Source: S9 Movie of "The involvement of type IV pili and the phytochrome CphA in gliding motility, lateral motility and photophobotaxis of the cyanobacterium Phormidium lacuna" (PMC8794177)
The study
The authors disrupt single genes of the type IV pilus apparatus, or the phytochrome gene cphA, by inserting a kanamycin resistance cassette. They compare mutants with wild type on agar, in liquid medium and in response to light from below.

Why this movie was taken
It is one of a series (S2 to S10) showing wild type and each mutant in liquid. This one is the pilQ mutant; PilQ is the proposed outer-membrane pore protein of the pilus. Filaments were grown without kanamycin for 5 days, cut and separated with a rotating knife (Ultraturrax), and placed in f/2 seawater medium in a Petri dish without agar. Single view, transmitted-light colour microscopy, 10x objective; no fluorescent marker is described. Recordings were made in real time (no time lapse) and are described as 30 s long; the exact duration of this file is unsure. No clock or scale bar is visible in the two frames supplied.

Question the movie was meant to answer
Do pilQ mutant filaments move in liquid medium, and if so, in what way and how much?

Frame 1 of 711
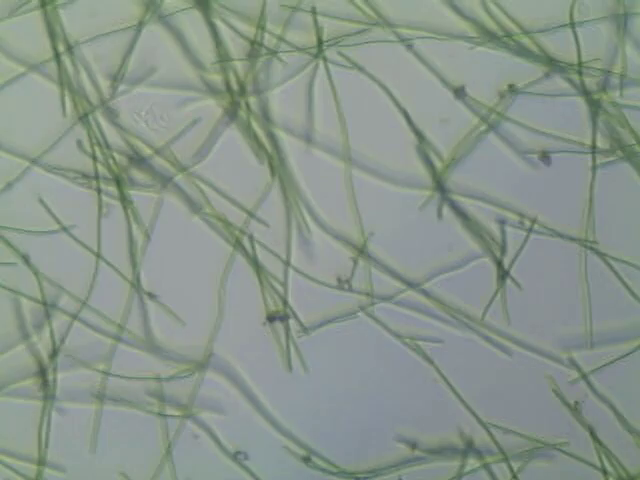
These are filaments (trichomes) of *Phormidium lacuna*, each a chain of many cells joined end to end; chlorophyll and phycobiliproteins absorb enough light to make them visible without a label. In filamentous cyanobacteria, movement usually runs along the filament's long axis, with reversals. Type IV pili are thought to drive it: PilB extends fibres of PilA pilin, the fibres attach to a surface or neighbour, and PilT-type motors retract them and pull. Many cells must pull in the same direction, probably helped by secreted polysaccharide. PilQ should form the pore through which the fibre leaves the outer membrane, so losing it should block this engine. The movie tests whether that abolishes movement in liquid, where filaments have little besides each other and the dish floor to pull on. Cyanobacteria carry many chromosome copies, so residual intact pilQ, if present after growth without kanamycin, could blur the result.

At the start, the mutant filaments are well pigmented and mostly long despite shearing. They cross, run side by side in loose bundles, and lie at several depths, some out of focus. Dark clumps sit against several of them. Contact between filaments therefore doesn't require movement now, and one frame can't show whether any are gliding.

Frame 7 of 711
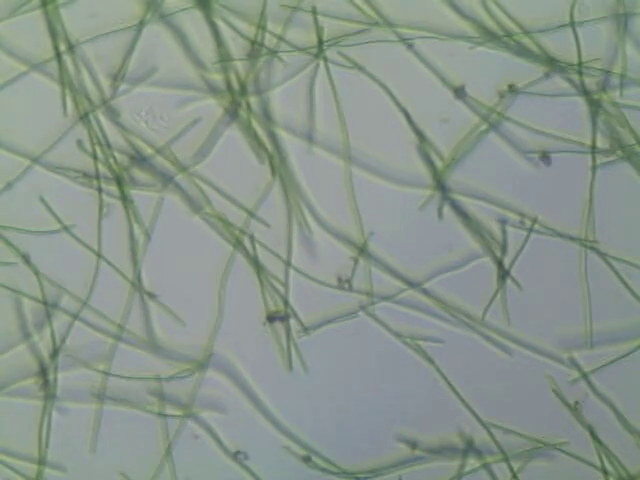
The mutant filaments haven't visibly moved. Their free ends, crossings and bends keep the same relation to one another, and the dark clumps stay in place beside their filaments. If the movie lasts about 30 s, only about a quarter of a second has passed. Gliding filamentous cyanobacteria typically travel up to a few micrometres per second, so even a working pilus motor would shift a filament by roughly a micrometre or less here, too little to show reliably at this magnification. This stillness therefore can't yet be credited to the loss of PilQ.

It does suggest that no strong current is sweeping the medium and no filament is flicking or swinging quickly. Filaments may also be steadied by the dish floor or by entanglement with neighbours. That makes a quiet baseline: a filament later sliding lengthwise while its neighbours stay put would suggest active gliding, whereas neighbours shifting together would suggest drift.

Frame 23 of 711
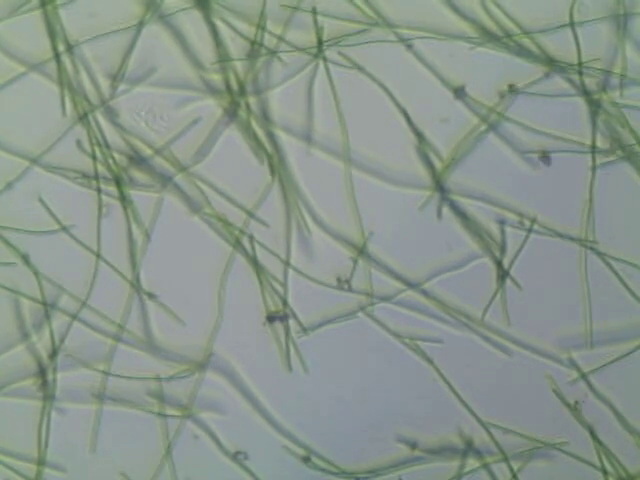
The mutant filaments still show no clear gliding. Free ends, including those projecting from the loose bundles, keep essentially the same overlap with their neighbours, and the dark clumps haven't travelled along the filaments they sit against. Any offsets are only a small part of a filament's width, too slight to separate a pull by the cells from settling or slow drift in the liquid.

If the movie lasts about 30 s, roughly 0.7 s has passed since the last note. A filament gliding at the few micrometres per second known from related species would have moved perhaps one or two micrometres, which is near the limit of what can be seen here. The stillness therefore begins to weigh against fast, widespread gliding, as expected if cells without PilQ can't pass pili through the outer membrane. It doesn't exclude slow movement or filaments pausing before a reversal, and entanglement could also hold them.

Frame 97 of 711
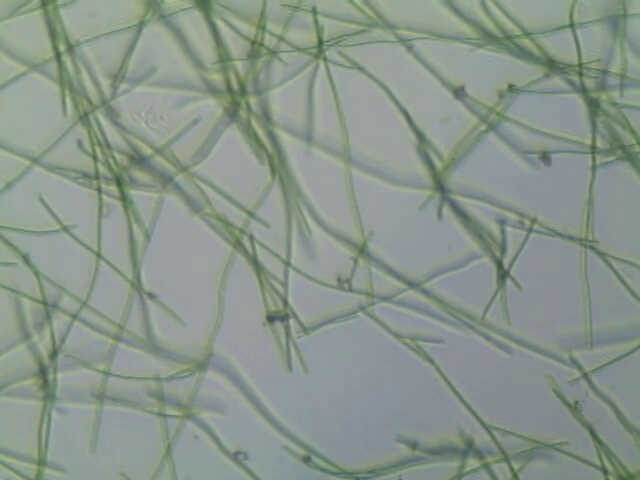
The dense bundle is beginning to rearrange, while most mutant filaments stay where they are and none visibly glides. Several strands of the bundle shift sideways together by about half a filament's width, and a thin filament running from a small dark clump into the bundle moves sideways by slightly less than its own width late in the interval. The clump itself stays put, so that filament is probably being carried by the bundle at its other end. In a separate tangle, a thin filament whose free end rests against a longer one starts a very slow turn, of about one degree.

If the movie lasts about 30 s, roughly 3 s have passed since the last note. *P. lacuna* has been clocked at about 0.8 to 2.2 micrometres per second on dish plastic (PMC13383048), so active filaments should have advanced by several micrometres lengthwise. Free ends instead keep their overhang.

That strengthens the case against fast, widespread gliding and fits a pilus motor with no usable exit through the outer membrane. The sideways shifts need another account: a local current, settling, strain in the bundle or some residual pull could all cause them. Wild type under the same conditions is needed to attribute the missing gliding to PilQ.

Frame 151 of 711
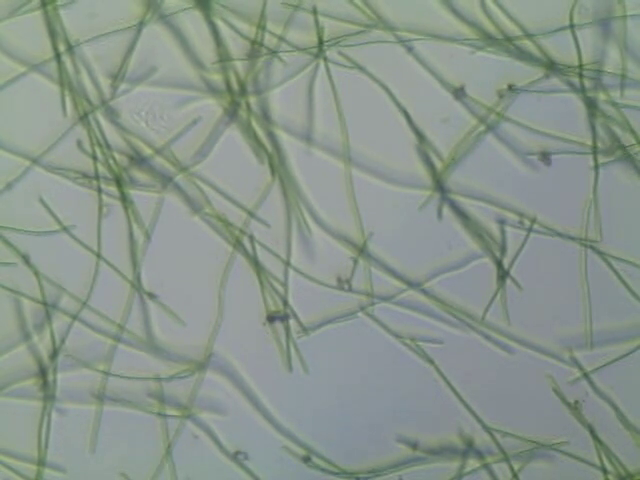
One mutant filament now swings like a lever, while the population still shows no clear gliding. Next to the dense bundle, its free end moves away from the filament it was lying against and opens a narrow fork of roughly a filament's width, mostly within about a second if the movie lasts 30 s. At the same time its other stretch, inside the bundle, shifts the opposite way. The point between them that stays still lies close to where it crosses the clump-bearing filament, so that crossing probably acts as the fulcrum. The end gains no obvious length beyond the bundle, so this is pivoting rather than lengthwise travel.

Neighbouring strands of the bundle, including blurred ones at another depth, move the same way as the buried stretch, whereas the neighbour's tip and the dark clumps stay put. The swing is therefore better explained by the bundle pushing one arm of the filament than by anything pulling at its free tip or by a current across the whole field. What moves the bundle can't be seen: stored strain, a local eddy or a hidden pull from residual pili remain possible. A filament can be swung this way without a pilus motor of its own.

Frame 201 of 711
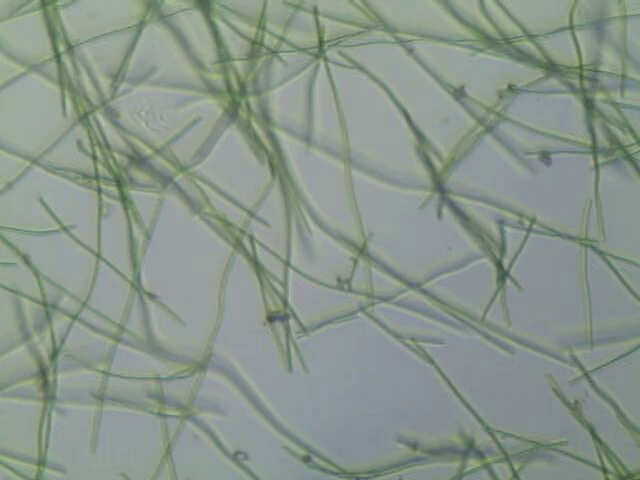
The dense bundle keeps shifting and keeps turning the filament that forked from its neighbour, while most of the population stays put. Over roughly 2 s (if the movie lasts 30 s), the free end first stays almost still and then moves outward again late in the interval. Its stretch inside the bundle moves the opposite way throughout, including while the free end pauses, along with other bundle strands. The neighbour's tip hardly moves, so a clear gap now separates the two, and there is little lengthwise gain.

This again looks like turning about the crossing partway along the filament. The free end's pause beside a steadily moving buried stretch suggests that the filament bends or catches before its free arm follows, although a small step could also be sharpened by video compression. A force acting on the whole bundle, such as an eddy, relaxing strain or hidden residual pulling, explains more than a single contact letting go. The clump-bearing filament and distant crossings show no comparable shift, which argues against general drift. Sustained gliding is still not evident, consistent with a pilus fibre lacking its PilQ exit, but localized sideways movement persists in this mutant.

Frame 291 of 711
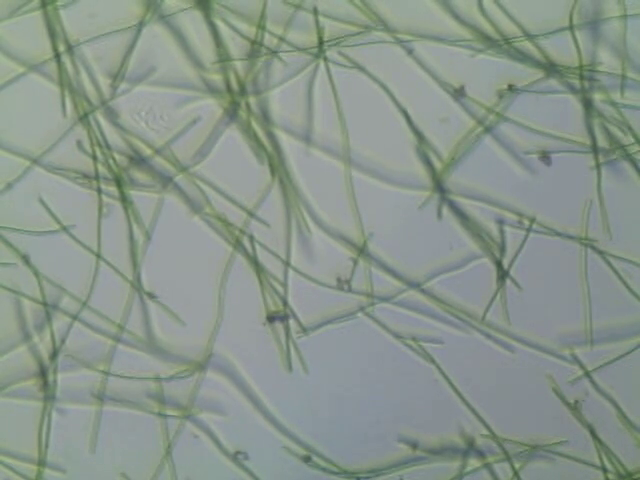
Most mutant filaments still don't glide, but sideways turning now goes on in two places. The filament that forked from its neighbour swings its free end outward by nearly another filament's width over about 2 s of this nearly 4 s interval (if the movie lasts 30 s), then stalls, just as the bundle's own shift runs out. The matched stop supports the idea that the bundle drives the swing. Its tip gains no clear length, and the clump-bearing filament and the neighbour beside its tip stay put.

In the separate tangle, the thin filament speeds up its turn, rotating about four degrees around its far end. Its free end, which had rested against the longer filament, slips past it and now protrudes slightly. Turning alone accounts for most of that protrusion, so no lengthwise slide is needed. The faster turn as the tip passes suggests that the contact had been holding it back. Near this tangle a longer wavy filament also edges sideways, by under half its width.

Filaments slipping past sticky contacts, perhaps helped by secreted polysaccharide, would fit, with the load coming from a current, settling or bending. Residual pulling by pili, or a force independent of PilQ, remains possible. Sustained lengthwise travel would be the stronger sign of a working motor, and it is still missing.

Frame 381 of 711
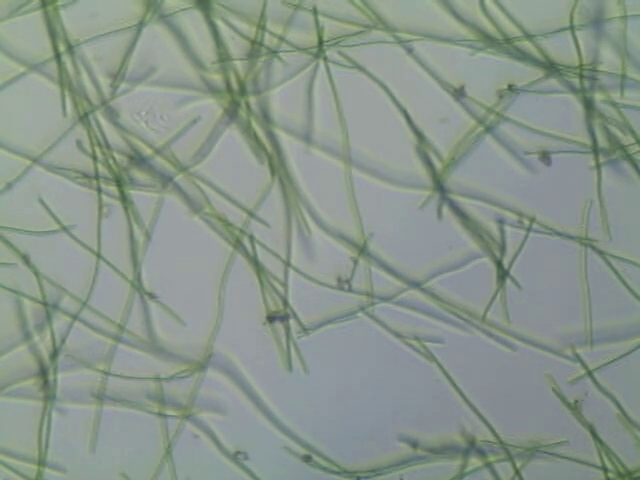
The mutant filaments are still moving sideways rather than travelling, now mainly in the small tangle and beside it. Over nearly 4 s (if the movie lasts 30 s), the thin filament turns by another three degrees, moving its protruding end sideways by about a filament's width without clearly gaining length. The long filament it crosses edges sideways, and its far free end peels gradually from the neighbour it overlaps, widening a small fork by roughly half a filament's width. The wavy filament beyond the tangle also creeps sideways by about half its width, a little faster than before.

The thin filament and the long one may be nudging each other at their crossing. The wavy filament moves at a nearly even pace, which a gentle steady load such as settling or a local current would give more readily than separate contact slips, though weak residual pulling could look similar. Tips projecting from the dense bundle and its dark clump nearly hold their places, so earlier movement there hasn't become sustained gliding, as expected if pili need PilQ to reach outside the cell.

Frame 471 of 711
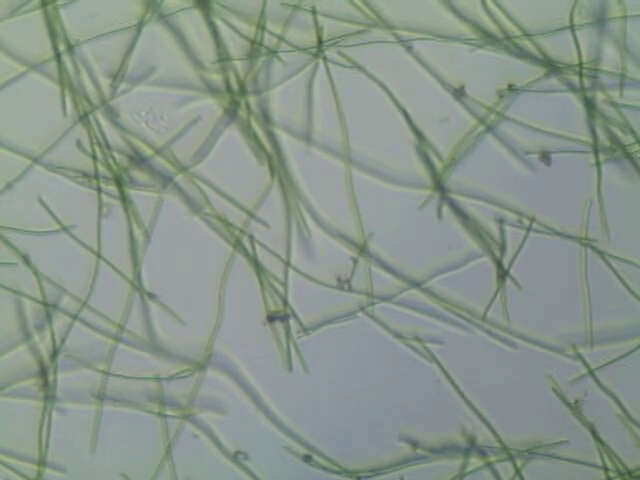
The mutant filaments keep moving sideways, and the dense bundle now reverses. Over nearly 4 s (if the movie lasts 30 s), its strands shift back by roughly half a filament's width toward where they started. The buried stretch of the swung filament goes with them, and its free end eases slightly back toward its neighbour without closing the fork. A reversal is hard to explain by stored bending running down once. It fits a bundle swayed by slow, changing flow, although pulls inside the bundle that change direction could do the same.

In the small tangle the thin filament turns by about three more degrees, carrying its free end sideways by about a filament's width. The wavy filament beyond it and the pair alongside creep on in their own steady direction by about half a width, and a blurred, curved filament toward the quieter side edges sideways too. Many other filaments, free ends and attached clumps hold still, so the whole field is not drifting.

Roughly 20 s in, even the slower published *P. lacuna* speed of about 0.8 micrometres per second on plastic (PMC13383048) would have carried a gliding filament well over ten micrometres lengthwise. Free ends away from the moving groups show no such advance, so the case that these filaments lack effective gliding grows stronger even though they are not at rest.

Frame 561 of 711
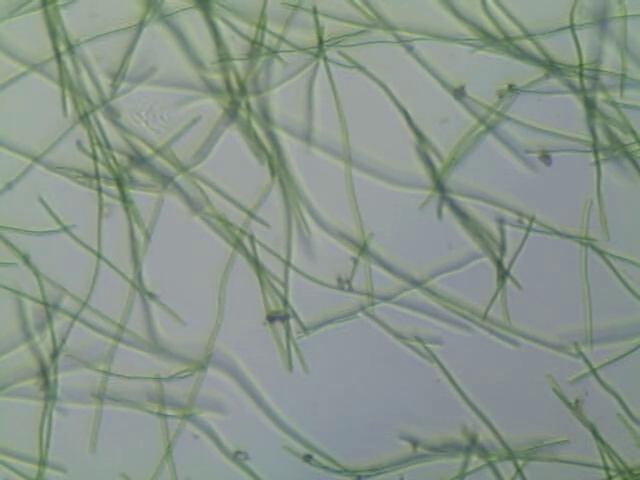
The thin filament in the small tangle makes one of its largest turns, about four degrees over nearly 4 s (if the movie lasts 30 s). Its free stretch sweeps sideways by more than a filament's width and comes to lie almost along the filaments it used to cross at a steep angle, so its tip is lost among blurred neighbours. Its far end stays close to the bundle that anchors it, which makes this a pivot about a held end and not gliding.

Beside the tangle, the wavy filament and the pair alongside continue to creep in one direction by about half a width, while most free ends and dark clumps elsewhere hold still. The dense bundle begins to ease back the other way after its reversal. Because neighbouring groups move at different paces and in different directions, a single drift of the liquid can't explain everything, but slow flow acting on filaments held at different points could.

The filaments are therefore still being moved. What they lack is travel along their own axes. Pauses before a reversal don't explain that well, because *P. lacuna* has been reported to change direction less than once a minute (PMC13383048) and so many filaments would have to pause together. Residual pulling, very slow creeping, shearing damage and restraint by entanglement remain possible.

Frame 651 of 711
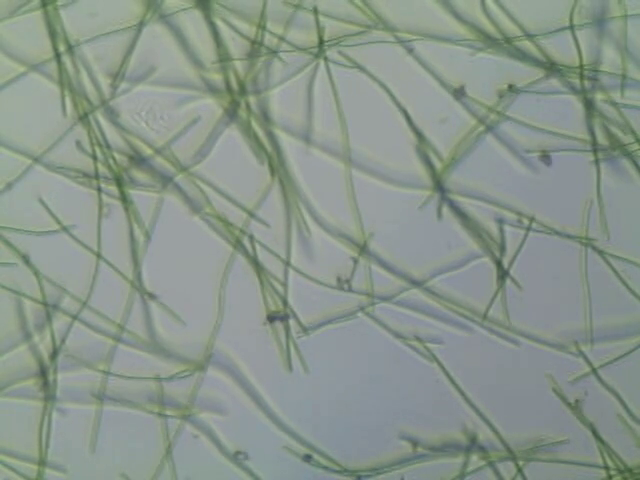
The mutant filaments' sideways movement slows but does not stop. Over nearly 4 s (if the movie lasts 30 s), the thin filament turns by only about one degree more, now lying almost alongside its neighbours, so contact with them probably checks it. The wavy filament beyond the tangle creeps on by about a third of its width in the same direction as before, and the dense bundle drifts gently back toward the position it held before its reversal. These small offsets add up from one interval to the next, so they are real displacement of the filaments.

Other free ends keep their overhang, and the dark clumps stay against the same stretches. Even filaments that cross only one or two others, with long free stretches, don't advance lengthwise. This weakens entanglement as the general explanation, although sticking to the dish floor could still hold them.

About 27 s in, sideways pivoting and creeping are confined to a few neighbouring groups, and sustained gliding is missing everywhere. That is what would be expected if pili can't be extended and retracted without the PilQ pore, while loosely held filaments are still moved by outside or internal forces. Shearing damage and very slow creeping remain possible, and wild type treated identically is needed to tie the missing gliding to PilQ.

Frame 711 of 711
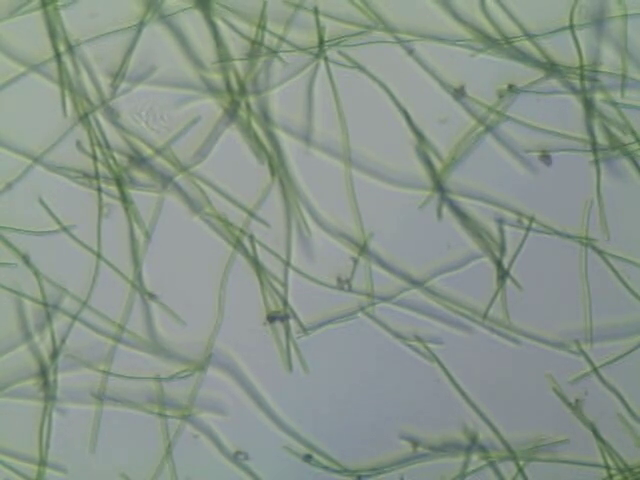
The mutant filaments end the movie with sideways creep still going on in one neighbourhood and stillness elsewhere. Over the last 2.5 s or so (if the movie lasts 30 s), the wavy filament beyond the small tangle moves on by about a fifth of its width and the dense bundle shifts slightly, while the thin filament has almost stopped turning and both forks stay open. With some displacement continuing, the system has not reached a final balance.

Over the whole recording, *pilQ* filaments moved sideways and by pivoting: the thin filament turned by about 18 degrees, sweeping its free side through about five widths, and the wavy filament crept sideways by two to three. Well-defined free ends elsewhere kept their position along their own axes to within about half a width. In the wild-type movie of the same series, free ends slide lengthwise by about seven to ten widths, so the missing gliding is a real difference between the two recordings.

That fits a type IV pilus motor whose fibres can't reach outside the cell without PilQ. The movie doesn't show pili, so it can't distinguish absent pili from ones that fail to grip or pull, and it doesn't show what drives the sideways movement. One recording per strain also leaves shearing damage or residual intact *pilQ* copies open.

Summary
*Phormidium lacuna* filaments are chains of cells thought to pull themselves along by extending, attaching and retracting type IV pili. PilQ should be the fibre's outer-membrane exit (PMC12288463), so losing it should disable the motor. If the file lasts 30 s, the *pilQ* filaments showed little change for the first 3 s. From then until about 10 s the dense bundle shifted sideways. A filament crossing it swung like a lever over a fulcrum near the clump-bearing filament, opening a fork that ended up nearly three filament widths wide and never closed. The bundle moved partly back at about 17–20 s and then slowly shifted the first way again.

In a separate tangle, a thin filament turned throughout, fastest between about 10 and 24 s, by about 18 degrees in all. A wavy filament and its neighbours beside the tangle crept steadily sideways by two to three widths until the end. The side of the field away from these groups stayed nearly still, and no sustained lengthwise gliding was evident.

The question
*pilQ* mutant filaments do move in liquid, but only in some groups and mainly sideways or by pivoting, by up to about five widths at a free end. Along their own axes, well-defined free ends away from these groups kept their place to within about half a width, and the creeping wavy filament gained at most about one. Frames 97 and 251 bracket the lever swing, 381 and 471 the bundle's reversal, and 201 and 561 most of the thin filament's turn. In the wild-type movie (S2), free ends slide lengthwise by about seven to ten widths. The movie, with that control, shows that gliding is missing here. It does not show what drives the residual sideways movement, and one recording per strain leaves shearing damage, or residual intact *pilQ* among the 20–90 chromosome copies per cell (PMC7292380), unexcluded.

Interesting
1. *A lever swing driven by the bundle (frames 97–471).* The free end moved outward while the buried stretch moved the opposite way, both stopped together, and both eased back when the bundle reversed. The bundle therefore probably drove the tip. The tip's brief pause may be partly a compression effect. What moved the bundle is unknown; a reversal argues against bending that simply ran down, and slow flow or changing pulls inside the bundle would fit. Tracer beads and killed or uncoupler-treated filaments would separate these.

2. *Steady creep beside a still field (frames 97–711).* Linked filaments crept one way while the bundle moved back and forth and others held still, so one uniform drift can't explain it. In the *pilB* movie (S6) whole clumps shift bodily by several widths, although PilB should power pilus extension; in the *pilN* movie (S8) almost everything is still. Sideways movement may therefore not need a working pilus motor, and may depend on how loosely filaments are held. I moderately favour a passive cause. Repeated recordings per strain in a sealed chamber, with whole-filament tracking, would test it.

3. *Bundles and attached clumps without the pore.* Filaments stay bundled and dark clumps stay attached throughout, so adhesion may not need PilQ-dependent pili; polysaccharide could suffice. Confidence is low, because bundles may predate shearing or reflect crowding. Polysaccharide staining and re-aggregation of dispersed mutant and wild-type filaments would test it.

